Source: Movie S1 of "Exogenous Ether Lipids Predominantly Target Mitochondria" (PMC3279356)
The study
The authors feed fluorescent (polyene) ether lipids to cultured COS7 cells to see where these lipids go in living cells. They also compare edelfosine, a synthetic anti-tumour ether lipid, with polyfosine, its fluorescent polyene analogue, and test how both affect cells.

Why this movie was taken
To compare living cells under four treatments during constant broadband UV illumination from a second (xenon) lamp. Upper left: carrier only (labelled control). Upper right: 50 µM polyene lyso-ether-phosphatidylcholine (lyso-ePC), a control lipid carrying the same fluorophore as polyfosine. Lower left: 50 µM edelfosine. Lower right: 50 µM polyfosine. Phase-contrast video microscopy, 100x objective; greyscale, with no fluorescence channel shown. The printed clock runs from 0 to 33 min over 420 frames (about 4.7 s apart if evenly spaced; the interval is not stated). Scale bar 20 µm.

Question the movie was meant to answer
Does the morphology of the cells, including their mitochondria and nuclei, change under constant UV illumination, and does this differ between the four treatments?

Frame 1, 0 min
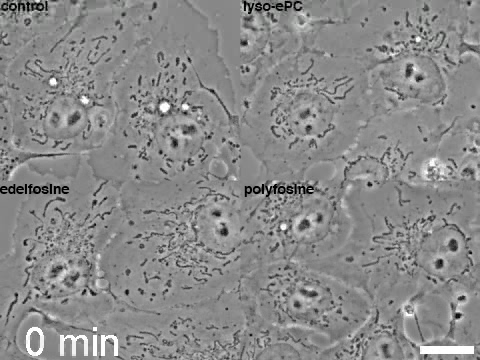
These are COS7 cells, monkey kidney fibroblast-like cells that spread so thinly that phase contrast resolves their organelles by optical density. Each nucleus holds dense nucleoli, where ribosomes are assembled, and is surrounded by mitochondria seen as dark rods and threads. In healthy cells, mitochondrial shape reflects a balance of fusion and fission plus transport along microtubules; calcium overload, oxidative damage or loss of membrane potential can tip it toward fragmentation and swelling.

The experiment asks whether ether lipids, which insert into cell membranes, upset this balance under UV. Edelfosine tests the drug structure without a polyene, lyso-ePC the polyene on another lipid, and polyfosine both together; the carrier control shows what light alone does. A light-excited polyene might also damage membranes photochemically.

At the start, cells in all four treatments are spread, with smooth nuclear outlines and compact nucleoli, and none shows widespread blebbing or collapse. Mitochondria already vary: the edelfosine cell in the close-up has long, wavy threads near its nucleus and shorter rods and dots farther out, one polyfosine cell has threads while its neighbour has mostly short pieces, and control cells contain many short rods. Short mitochondria alone therefore cannot signal toxicity; each cell must be compared with its own start. The bright granules in control cells are probably lipid droplets or vesicles.

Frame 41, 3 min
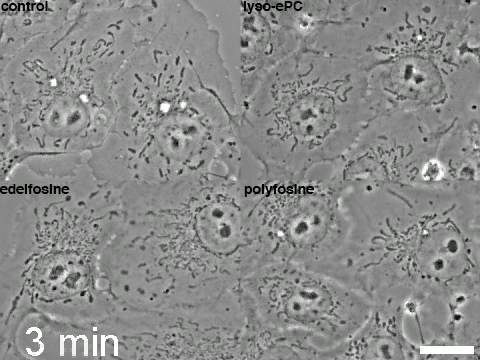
Mitochondria stay mobile in all four treatments, and the clearest rearrangement is in the edelfosine cells. In the left-hand one, long curved threads in the outer cytoplasm bend, curl and reposition, and by 3 min one has drawn in around a knob-like end while dots and short pieces stand beside it; a dense mitochondrial mass remains beside the nucleus. Its neighbour keeps wavy threads, including a long one reaching into the outer cytoplasm. Uneven pulling by motors along microtubules would explain this without any fission, and nothing yet suggests that the drug is fragmenting the network.

Control mitochondria change places but remain short rods, so UV alone has not visibly altered them yet. Lyso-ePC and polyfosine cells keep many threads, giving no sign so far that the excited polyene causes rapid damage. Nuclei and nucleoli persist, and the cells stay spread, so none of these treatments has caused gross collapse.

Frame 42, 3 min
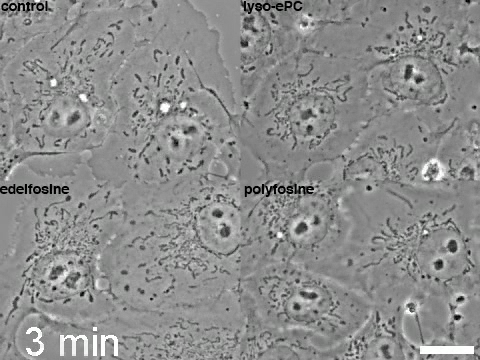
Within the same clock minute the cells changed little. In the right-hand edelfosine cell, wavy threads stand out beside the nucleus and reach into the outer cytoplasm, and the left-hand cell shows curved threads above its dense perinuclear mass. Both networks therefore still mix threads with short pieces, and a few seconds is too short for fission or fusion to have reshaped them.

The round dark bodies in the right-hand cell's outer cytoplasm stay nearly in place while neighbouring threads shift; they could be lysosomes, endosomes or rounded mitochondria, which phase contrast alone cannot separate.

Control mitochondria remain short rods, lyso-ePC and polyfosine cells keep their threads, and nuclei look unchanged, so no treatment-specific injury is evident yet.

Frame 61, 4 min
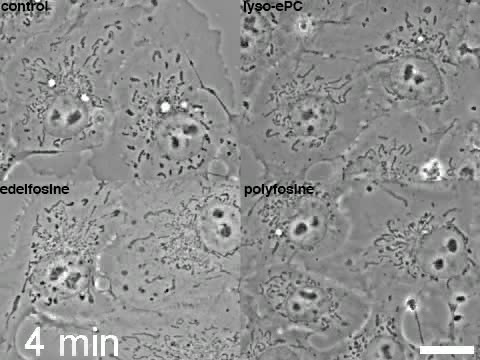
The left-hand edelfosine cell is reorganising its mitochondria, with a modest shift toward short pieces. Rods beneath its nucleus give way to separate dots and stubs late in the minute, and the mitochondria above the nucleus look more punctate, although a few threads remain farther out. Fission or rounding would explain this, but threads tilting out of focus could look similar. Its neighbour argues against uniform fragmentation: a long wavy thread persists in its outer cytoplasm, and the round bodies nearby barely move.

In the right-hand polyfosine cell, several mitochondria are hooked or folded back like hairpins. They bend a little more but still reach as far from the nucleus, so the network is flexing rather than retracting.

Control mitochondria still move as short rods, and lyso-ePC cells keep their threads. Nuclei and cell spreading remain intact throughout, so these are local organelle changes, not yet evidence of drug or light toxicity.

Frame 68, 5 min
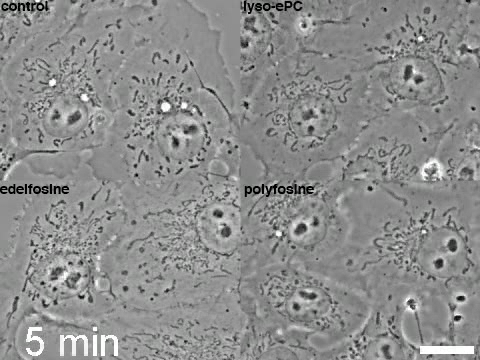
The cells are still remodelling their mitochondria locally, with no treatment showing a clear, network-wide failure. In the left-hand edelfosine cell, mitochondria at the far edge of the cluster above the nucleus curl into a loop around smaller pieces, while the straight threads running toward the nucleus become less distinct. Bending, uneven microtubule pulling or fission could each contribute. Its neighbour keeps the long wavy thread in its outer cytoplasm, so the shift toward short pieces has not become general.

Lyso-ePC mitochondria also curl beside the left-hand nucleus, so looping is not specific to edelfosine. In the right-hand polyfosine cell, hairpin-folded threads still extend well outward.

Control mitochondria remain mostly short and mobile, and nuclei, nucleoli and cell spreading persist under every treatment.

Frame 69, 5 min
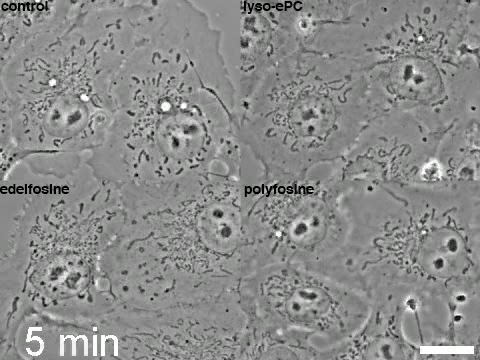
The cells mostly hold their organisation over this short interval, with mitochondria making only small local movements. In the right-hand edelfosine cell, the long wavy thread in the outer cytoplasm and the fine threads nearer the nucleus persist, and the round bodies keep their positions. The left-hand cell keeps both its punctate perinuclear mass and separate rods farther out, so its shift toward short pieces has neither clearly spread nor reversed. Such a difference between neighbours given the same drug and light probably reflects each cell's own balance of fission, fusion and transport, or its thickness, rather than a uniform edelfosine response.

Beside the left-hand lyso-ePC nucleus, the mitochondrial loop now looks more open, which suits a flexible thread bending or moving slightly out of focus better than lasting swelling. Control rods and polyfosine threads remain recognisable, and nuclei and spreading are intact, so at about 5 min no treatment shows clear injury under UV.

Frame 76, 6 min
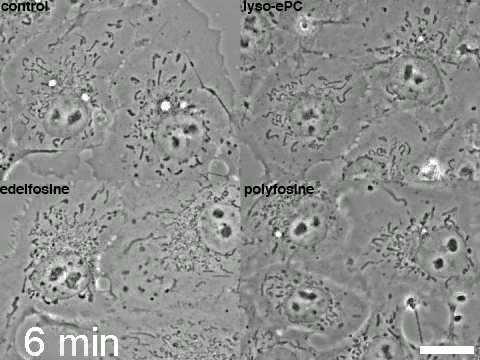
The edelfosine cells show a tentative drift toward shorter mitochondria near the nucleus, and the right-hand cell now hints at it too. Its fine perinuclear threads look more granular by 6 min, while the long wavy thread farther out persists and the round bodies nearby stay almost still. If this is fission, it is local, acting on the crowded perinuclear pool first, but overlapping threads moving slightly out of focus could look the same. In the left-hand cell, the outer loop has become less distinct among dots and stubs, and a few outer rods look club-shaped, perhaps from a thread folding or one end swelling.

In the right-hand polyfosine cell, the hairpin-folded thread stays in place among shorter curled rods, and a long thread still reaches toward the periphery, so bending and transport explain its small changes as well as fission does.

Control rods and lyso-ePC threads keep their character, and nuclei and cell spreading remain intact. Any edelfosine effect is still tentative.

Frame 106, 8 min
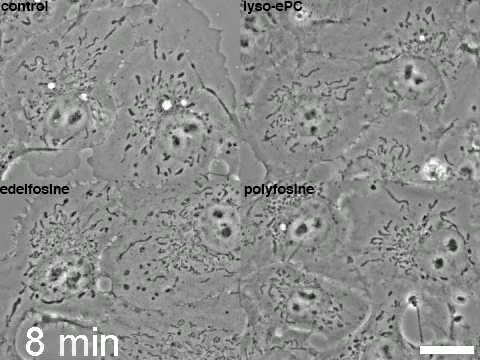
The edelfosine cells show mild, uneven shortening of their mitochondria but no general fragmentation. In the right-hand cell, fine threads still stand out in the perinuclear pool while more short rods appear in the outer cytoplasm, and the resolvable pieces average about a tenth shorter than at 3 to 6 min. A little fission would do this, but so would overlapping threads being resolved differently. Its long wavy thread bends but stays in one piece, and the round bodies remain nearly still. In the left-hand cell, the stubs beneath the nucleus give way to a longer, nearly continuous curved strand, by fusion or by end-to-end alignment that phase contrast cannot distinguish. Farther out, a knob-ended thread curls and straightens, which suggests folding more than progressive swelling.

Lyso-ePC mitochondria beside the left-hand nucleus uncurl into more open threads, while the right-hand polyfosine cell mixes short, curled rods with threads still reaching outward. Control rods keep moving. With nuclei and spreading preserved throughout, ordinary mitochondrial remodelling still explains these changes better than drug or light injury.

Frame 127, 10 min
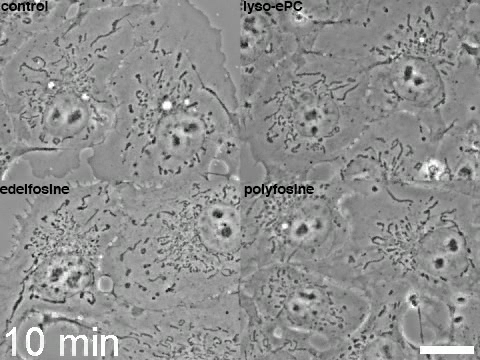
Mitochondria are now curling in several treatments, including the carrier control, so the behaviour is not specific to an ether lipid. A wavy control thread near the left-hand cell's edge closes into a ring-like loop, small loops appear around the left-hand lyso-ePC nucleus, and a mitochondrion beneath the left-hand edelfosine nucleus folds into a hook within the first minute and stays folded. Bending under uneven motor forces could do this; early light stress is possible, but looping also came and went earlier.

In the right-hand edelfosine cell, the long wavy thread that had persisted separates into two pieces by 9 min, and the gap remains. This is the best candidate yet for a single fission event, although an out-of-focus bridge could still join them. One nearby round body now looks pale-centred.

The lower-left polyfosine cell shows more short pieces, while its right-hand neighbour keeps outward-reaching threads. Nuclei and spreading remain intact, so no treatment shows general injury.

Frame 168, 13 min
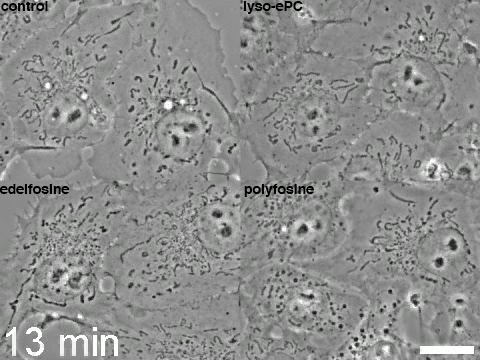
Polyfosine cells are now failing, the first change specific to one treatment, and a cell at the lower edge is furthest along. Its nucleolus fades between about 10 and 12 min and its nuclear interior brightens by about 12.5 min while its mitochondria are still dense; the remaining rods then contract to dark, round dots by 13 min. Nuclear injury is thus already visible before its mitochondria lose density.

In the lower-left cell, short rods shorten further from about 12.5 min and by 13 min are mixed with separate dark dots, while its nucleoli are only beginning to fade. Dots also replace rods in the cell above. The right-hand cell keeps outward-reaching threads but gains dots near its nucleus, so cells differ in timing. Swelling as well as fission is likely, probably from photo-oxidative membrane damage, calcium entry or lost membrane potential.

Lyso-ePC cells, with the same polyene and light, keep threads, so the fluorophore alone seems insufficient; where polyfosine accumulates may matter. Edelfosine cells also keep threads, and the gap in the right-hand cell's strand persists, so it is probably a real fission. Control mitochondria remain rods and wavy threads, and all the polyfosine cells remain spread.

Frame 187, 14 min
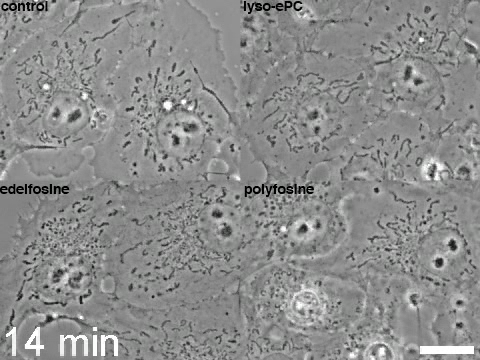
Two polyfosine cells go from organelle injury to probable lytic death in about a minute. The lower-edge cell, whose nucleolus had already faded, loses its dark mitochondria at about 13.5 min. In the lower-left cell, mitochondria become rounder and darker, and several whole rods beside the nucleus contract into single spheres within 5 to 10 seconds at about 14 min without visibly dividing. They then lose density and turn into pale-centred rings, as expected if the inner membrane fails and the matrix swells and is diluted.

Its nucleus does not wait: one nucleolus fades over the half minute before the mitochondria clear, another fades as they clear, and the nuclear edge then draws inward by about 2 to 3 µm and becomes a bright ring. A permeabilised plasma membrane letting ions and water in and soluble protein out would explain this. The cell stays spread without blebbing, which fits necrosis better than apoptosis, and nuclear shrinkage can occur in both; no permeability dye confirms it.

The cell above keeps dots and dark nucleoli, while the right-hand cell and one at the lower-left corner still have threads. Control, lyso-ePC and edelfosine cells keep mobile mitochondria and intact nuclei, strengthening the case that polyfosine plus UV is the damaging combination.

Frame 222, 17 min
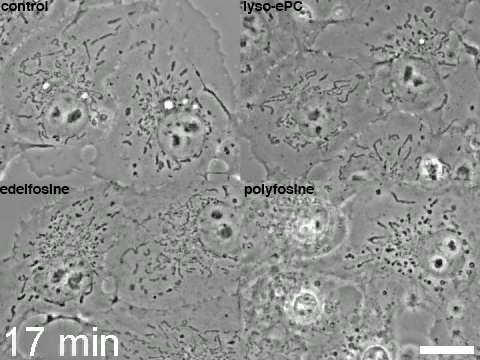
The upper-left polyfosine cell now dies much as its two neighbours did, so those deaths were not isolated accidents. Its mitochondria become rounder, larger and darker by about 16 min. Between about 16.5 and 17 min they abruptly lose density, many becoming rings, and the cytoplasm turns pale and granular. The larger nucleolus fades over the same half minute rather than after it, and a bright nuclear edge appears; the smaller nucleolus is still dark at 17 min. Gradual organelle injury followed by sudden collapse suggests accumulating membrane damage that crosses a threshold, probably when the plasma membrane becomes leaky.

The right-hand cell has now entered the earlier stage: its threads shorten from about 15 to 16 min and by 17 min are mostly dots, with a few threads left farther out and one or two rings beside the nucleus. Its nucleoli and nuclear outline remain intact. The lower-left-corner cell keeps curled threads. Staggered timing probably reflects differences in polyfosine uptake or cell thickness. The lower-left cell stays spread with a ringed nucleus and no recovery.

Control, lyso-ePC and edelfosine mitochondria curl and move but keep rods or threads, and their nuclei are intact.

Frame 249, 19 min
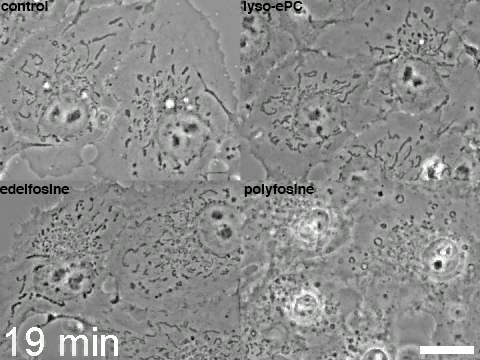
The right-hand polyfosine cell, long the one with the best-preserved mitochondrial network in full view, now dies by the same sequence. Its remaining threads shorten and thicken at about 18 min. Within roughly 20 seconds its dark, rounded mitochondria then lose density across the cell, many becoming pale-centred rings, as expected if their inner membranes fail and their matrices swell.

One isolated bent thread contracts into a stout body and then a single ring within about half a minute without visibly dividing, like the rods that became spheres in the lower-left cell, so whole mitochondria can round up by swelling rather than fission. The rings afterwards barely move, suggesting that transport has stopped, probably from ATP loss or cytoskeletal damage.

One nucleolus fades from about 18 to 19 min, as the mitochondria clear, while the other is still dark; the nuclear edge brightens and starts to draw inward. The cell stays spread, which again fits necrotic permeabilisation.

The partly visible cell at the lower-left corner still has threads and short rods, though one closes into a ring by 19 min. Control, lyso-ePC and edelfosine cells keep mobile rods or threads and intact nuclei, though the right-hand edelfosine cell shows more short pieces. None shows this abrupt clearing.

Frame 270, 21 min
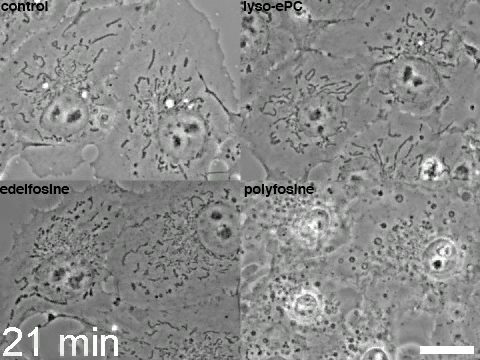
Another polyfosine cell is beginning to fail: the partly visible one at the lower-left corner, which had kept a network longest. From about 21 min its threads and bent rods thicken, darken and contract into stout bodies, the stage that preceded collapse in its neighbours. A mitochondrion that had closed into a ring becomes a dark, filled sphere.

In the dead right-hand polyfosine cell, the swollen mitochondria hardly change position, consistent with lost transport, while their pale centres begin to darken gradually, at different times in different rings. The nuclear outline and dense nucleolus beside them stay sharp, so a shared focus shift is an unlikely sole cause; matrix proteins may be aggregating or condensing. This is not evidence of recovery.

Edelfosine mitochondria still bend and move: the right-hand cell's hooked strand opens out and curved threads lie around it, but long threads remain scarcer than early in the movie, so partial shortening has persisted. Control and lyso-ePC cells keep mobile rods and threads. Their nuclei remain intact, so UV alone or with either lipid has not yet reproduced polyfosine's collapse.

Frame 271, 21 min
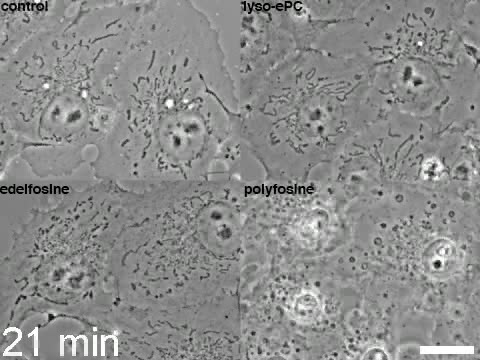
The corner polyfosine cell is now in the fast phase of collapse. Within these few seconds its stout rods draw up into compact, round bodies, and the first one to round already has a paler centre. Contraction this quick, with no visible splitting, fits mitochondria swelling into spheres rather than dividing. The other polyfosine cells stay essentially fixed, with swollen mitochondria in place and one dense nucleolus in the right-hand cell.

The survivors under other treatments keep making small movements. In the right-hand edelfosine cell, the long wavy thread at the edge of the network stays in one piece, and short rods around it bend and shift without rounding up. Control rods, lyso-ePC threads and loops, and all nuclei outside the polyfosine group look intact, so the difference between treatments holds.

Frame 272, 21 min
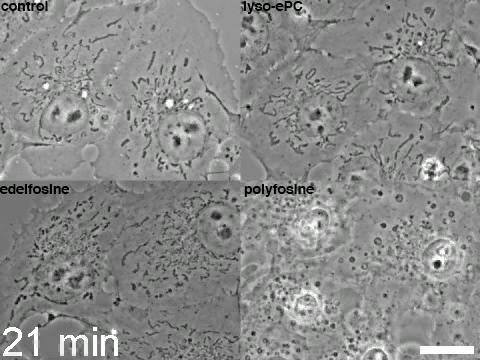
The corner polyfosine cell's mitochondria lose density over these few seconds. Several of the bodies that had just rounded now have pale centres with dark rims, while a sphere farther out is still dark, so single mitochondria fail within seconds but not all at once. This is the same step seen in the other polyfosine cells, probably matrix swelling and dilution once the inner membrane gives way.

The right-hand edelfosine cell shows none of this: its long wavy thread remains continuous, the rods inside it shift only slightly, and both nucleoli stay dense. The left-hand edelfosine cell keeps its short rods and dots, a shape it has carried for many minutes without dying, so short mitochondria are not by themselves a sign of imminent death. Control and lyso-ePC cells keep their rods, threads and intact nuclei.

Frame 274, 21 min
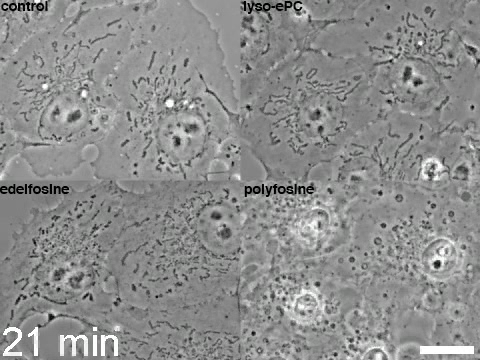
The corner polyfosine cell continues to clear: over about 10 seconds its rings grow paler in the middle and its smaller bodies lose contrast, while one outlying mitochondrion remains a dark sphere. The lag suggests that each mitochondrion reaches its own breaking point, although all lie in the same failing cell. The earlier-killed polyfosine cells keep their swollen mitochondria and ringed nuclei in place, and the right-hand cell's dense nucleolus persists.

Elsewhere there are only small shifts of individual mitochondria. The edelfosine cell's long wavy thread stays continuous, the lyso-ePC loop above the left-hand nucleus keeps its shape, and control mitochondria remain rods and threads. None of these cells is in the fast phase, but a slower build-up of membrane damage could be hidden, because phase contrast reports shape and density rather than membrane potential or lipid oxidation.

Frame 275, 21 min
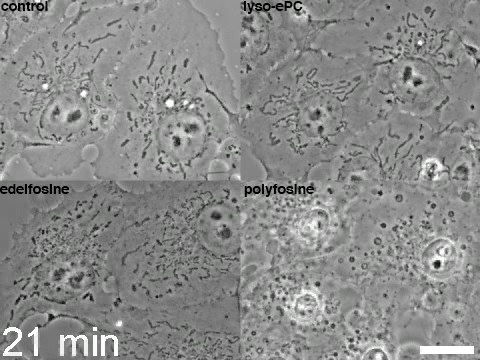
The last dark sphere in the corner polyfosine cell now loses density at its centre, some seconds after the mitochondria around it, which completes this cell's collapse by the same rounding, darkening and clearing as its neighbours. Every polyfosine cell whose mitochondria can be followed here has now failed, the last about 8 min after the first.

No other treatment shows this. In the right-hand edelfosine cell, the long wavy thread at the network's edge stays continuous, the bent rods beneath it only shift or flex, and the nucleus keeps its smooth outline and two dense nucleoli. Control and lyso-ePC cells keep their rods, threads and intact nuclei. Phase contrast still cannot exclude slower, hidden membrane damage in these survivors.

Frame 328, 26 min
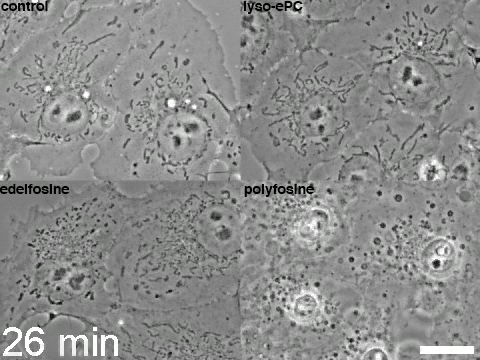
The edelfosine cells continue a slow shortening of their mitochondria, without the abrupt collapse seen with polyfosine. In the right-hand cell, the long wavy thread at the network's edge thins, then separates into pieces at about 24 to 25 min, and only short rods remain there at 26 min. In the left-hand cell, rods give way to small dots, most clearly above the nucleus, where the resolvable pieces now average about a quarter shorter than at the start. Fission is the likeliest cause, although softer focus may hide thin connections. Both nuclei stay intact, and the cell along the lower edge keeps threads.

Control mitochondria change shape rather than length: in the right-hand cell, straight rods become hooks and small loops, while its neighbour gathers threads near the nucleus. Left-hand lyso-ePC mitochondria curl too. Some light stress may therefore be building in the survivors, so edelfosine's effect cannot be separated cleanly from UV.

In the dead polyfosine cells, most ring-shaped remnants fill in gradually to dark spheres, each at its own pace, while nuclear outlines stay sharp; condensing protein explains this better than a focus change alone. The corner cell's rings fade instead to faint remnants. None regains movement.

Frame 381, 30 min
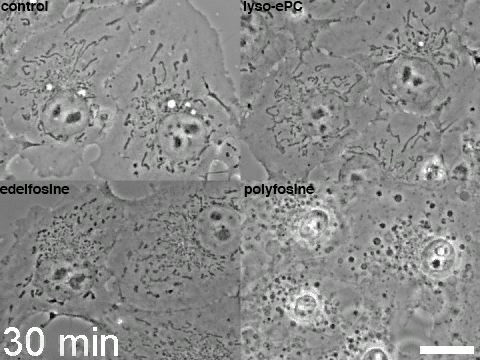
The control cells straighten and extend part of their mitochondrial network again, which weakens the suggestion at 26 min that light stress was steadily building in all survivors. In the right-hand control cell, hooks and small loops above the nucleus give way to longer rods pointing outward, and its neighbour's threads spread away from the perinuclear cluster. Microtubule transport and bending can explain this, perhaps with some fusion.

The edelfosine cells do not recover in this way. The left-hand cell's pieces become slightly shorter still, while the right-hand cell holds at mostly short rods; its curved strands above the nucleus persist as an arch, although a hooked one beside them straightens. Fission outpacing fusion is likely, perhaps linked to the drug, although cells differ and focus may hide links. The pieces neither swell nor clear, and both nuclei stay intact.

Lyso-ePC cells retain wavy threads despite carrying the same fluorophore. In the dead polyfosine cells, remnants stay in place as dark spheres become slowly more conspicuous, probably from condensing protein.

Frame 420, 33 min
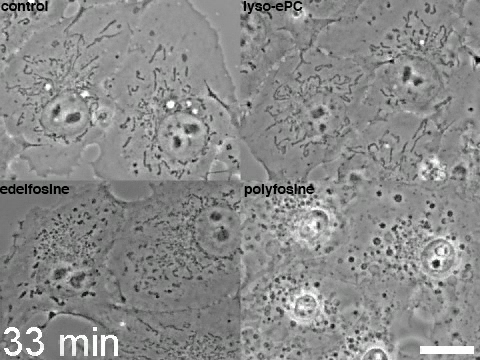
The left-hand edelfosine cell takes its mitochondrial shortening a step further: above its nucleus, many remaining short rods become compact, dark dots by about 31 to 32 min and stay that way at 33 min. Rounding of pieces already produced by fission would explain this, probably under combined drug and light stress. It resembles the stage before collapse in polyfosine cells, but these dots are smaller and neither clear nor become rings, and the nucleoli stay dense. Its neighbour keeps mobile short rods and an intact nucleus, so the response remains uneven, and whether either cell would die later is unknown.

Control mitochondria stay threadlike, with long strands reaching outward in the left-hand cell, and lyso-ePC threads curl and loop without breaking up, so neither UV nor the polyene alone reproduces these changes here. Polyfosine remnants and ringed nuclei stay fixed. Within 33 min, then, only polyfosine under UV causes visible mitochondrial swelling and nuclear collapse; a polyfosine group kept dark would be needed to prove light is required.

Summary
COS7 cells maintain a mobile mitochondrial network through fusion, fission and microtubule transport, which needs ATP and intact membranes. Under UV, control and lyso-ePC mitochondria bent, looped and moved as rods or threads for 33 min, around intact nuclei. Edelfosine cells drifted unevenly toward short rods and dots without swelling or collapse: above the left-hand nucleus, resolvable pieces shortened by about a third over the whole movie, while the right-hand cell lost most of its long threads before about 20 min.

Polyfosine cells kept rods or threads until about 12 min, then collapsed one by one: a lower-edge cell at about 13.5 min, the lower-left at 14, the upper-left at 16.5 to 17, the right-hand at 18 to 19, and one at the lower-left corner at 21.5 to 22. Mitochondria rounded and darkened, then lost density within tens of seconds. Nucleoli faded before or during this clearing, and in the cells best seen the nuclear edge drew inward and brightened. The cells stayed spread, so lytic, necrosis-like death is likelier than apoptosis. Excited polyfosine probably oxidised membranes until they leaked, but the movie shows neither lipid oxidation nor permeability. In other cells, a light-activated dye confined to mitochondria also fragments them (PMC6744920). The remnants never regained movement or thread shape.

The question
Yes: morphology changes under constant UV, and it differs strongly between treatments. The movie answers this clearly for polyfosine. At 0 and 5 min all four groups have intact nuclei and recognisable mitochondria; at 14 min some polyfosine cells have collapsed while others survive; at 21 min the last one is just rounding up its mitochondria, and by 22 min all those that can be followed have failed, while the other groups keep intact nuclei to 33 min. It answers only partly for edelfosine, because shortening was gradual, uneven between few cells and sensitive to focus, and 33 min is short for a drug whose necrotic killing of glioma cells was examined over hours (PMC4278276). Lyso-ePC stays close to control, so the polyene plus light is not enough. Without polyfosine kept dark, the need for UV remains unproven.

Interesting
First, polyfosine cells collapsed minutes apart but each abruptly, and the nucleus was not simply a late victim: in the lower-edge cell the nucleolus faded more than a minute before the mitochondria lost density, and elsewhere the two overlapped. This could reflect a damage threshold reached sooner where uptake is higher, with ion changes reaching nucleus and mitochondria together. I am confident of the timing, less of the cause. Imaging membrane potential and a permeability dye together, with polyfosine fluorescence measured per cell, would test it.

Second, whole rods and threads contracted into single spheres or rings without visibly dividing, within 5 to 30 seconds, in the lower-left cell at 14 min, the right-hand cell at 18 min and the corner cell at 21 min. Mitochondria may therefore round by swelling rather than Drp1-driven fission. Confidence is moderate to good; Drp1 inhibition with a matrix marker would test it.

Third, after death, pale-centred remnants in the right-hand cell filled in to dark spheres gradually from about 20 to 28 min, each at its own pace, while the nuclear outline stayed sharp, and one nucleolus stayed dense while its partner faded. Proteins may condense, and the two nucleoli may differ in composition or exposure. Confidence is moderate for the filling, low for its cause; z-stacks, electron microscopy and tagged matrix and nucleolar proteins would tell.

